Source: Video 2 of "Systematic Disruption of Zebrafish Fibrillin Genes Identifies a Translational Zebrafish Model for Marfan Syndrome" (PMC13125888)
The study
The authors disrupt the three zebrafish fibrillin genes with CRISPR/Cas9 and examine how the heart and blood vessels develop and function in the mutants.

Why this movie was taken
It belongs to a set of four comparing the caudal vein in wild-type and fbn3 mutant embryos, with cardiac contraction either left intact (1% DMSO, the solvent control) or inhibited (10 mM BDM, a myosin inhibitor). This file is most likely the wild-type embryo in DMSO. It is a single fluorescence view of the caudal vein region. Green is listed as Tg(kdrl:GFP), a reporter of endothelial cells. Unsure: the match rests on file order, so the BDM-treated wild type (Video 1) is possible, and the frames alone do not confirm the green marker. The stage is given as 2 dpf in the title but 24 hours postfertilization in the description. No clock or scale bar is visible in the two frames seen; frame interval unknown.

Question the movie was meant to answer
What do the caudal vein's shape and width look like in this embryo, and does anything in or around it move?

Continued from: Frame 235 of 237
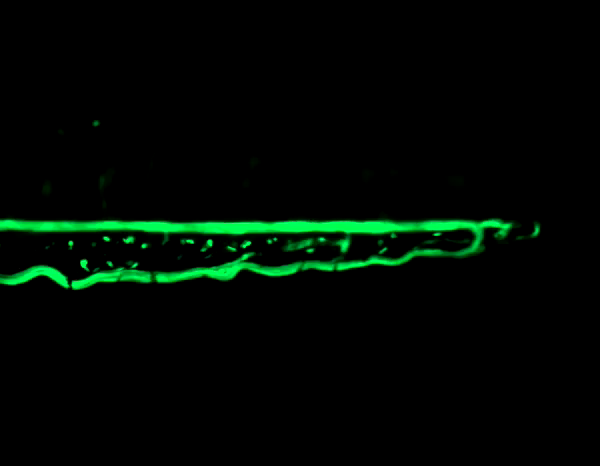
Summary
The heart pumps blood tailward along the straight caudal artery. Blood turns near the tail tip and returns through the undulating caudal vein, while side branches and the plexus between them carry slower traffic. Most signal behaves like moving blood cells, not the steady endothelial outline expected from kdrl:GFP.

Pulses recur regularly, about every 13 frames, giving roughly 18 beats; each image is held for about three frames, so a beat is sampled only four or five times. The artery is clumped at frames 63 and 191 and smooth at 146 and 235, as expected if cells blur during systole and resolve as flow slows. Arterial intersegmental vessels respond strongly, with cells streaking dorsally and then slowing (frames 48–75, 191). Venous ones carry cells ventrally; the pulse still reaches the anterior ones, while the one nearest the tail tip drains steadily (frames 13–34).

Plexus channels fill and empty intermittently. Cells gathered above the vein's crest drained into it (frames 135, 161), and one creeping cell reached the vein's edge and broke up, leaving a thin body beside a fixed cell (frames 155–197). Some spots never moved and are probably lodged cells. The distal loop lost most of its cells and stayed nearly empty (frames 212–235), while the vein's course persisted.

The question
The movie answers this partly. The perfused caudal vein is a narrow, nearly continuous channel with repeated bends, a little over 0.8 times the artery's perfused width. That width hardly varies with the pulse or over the movie, and there is no ballooning. Blood clearly moves through the artery, vein, intersegmental vessels and plexus in every beat.

Pulsatile flow shows that the heart is beating, so this is very probably a DMSO embryo. The companion files fit: two (Videos 1 and 3 by file order) show pooled blood with little or no motion, as BDM should produce, and the fourth shows flow with stagnant-looking patches of cells ventral to it. The narrow vein fits wild type, but the movie cannot prove genotype. Flow through arterial and venous intersegmental vessels fits 2 dpf better than 24 hours, when blood makes a simple artery–vein loop [PMC10706262] and the sprouts that form these veins have not yet appeared [PMC6737902]. Because the signal seems to mark blood cells, wall position and full vein width remain unseen, and without a scale bar no absolute width can be given.

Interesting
First, the intersegmental circuit can be followed. Cells move tailward along the dorsal longitudinal vessel, descend a venous segment, vanish at the artery's dorsal edge, and a stream then emerges beneath (for example frames 48–69 and 102–129). In the most anterior venous vessel, seven clear arrivals were each followed within three to six frames by a stream, and in the mid-tail vessel three arrivals added three cells to the plexus (frames 93–152). This is expected anatomy, since venous segments lose their aortic connection and drain to the vein [PMC6737902]. I am fairly confident that they pass beside the artery, although its glare hides the crossing; volumetric imaging with separate endothelial and blood reporters would show it.

Second, flow is shared unevenly among small channels. Ahead of the connecting branch, cells sometimes ringed a dark centre (frames 135, 197), and the distal tail-tip loop emptied to about a quarter of its usual signal while a cross-channel kept carrying cells (frames 212–235). This could be chance in which few cells enter, or an early step toward pruning a redundant loop; the pruning is a guess. Following endothelium and flow over hours would test it.

Third, the vein's stream parts around a dark spot at its ventral bend throughout the movie. It stays in one place and appears in smooth and clumped flow alike, so it is not a gap that opens only in slow flow. A transluminal pillar, known in this plexus at this age [PMC10706262], or a cell-poor zone where a tributary joins could explain it. A plasma dye with an endothelial membrane marker would distinguish them.

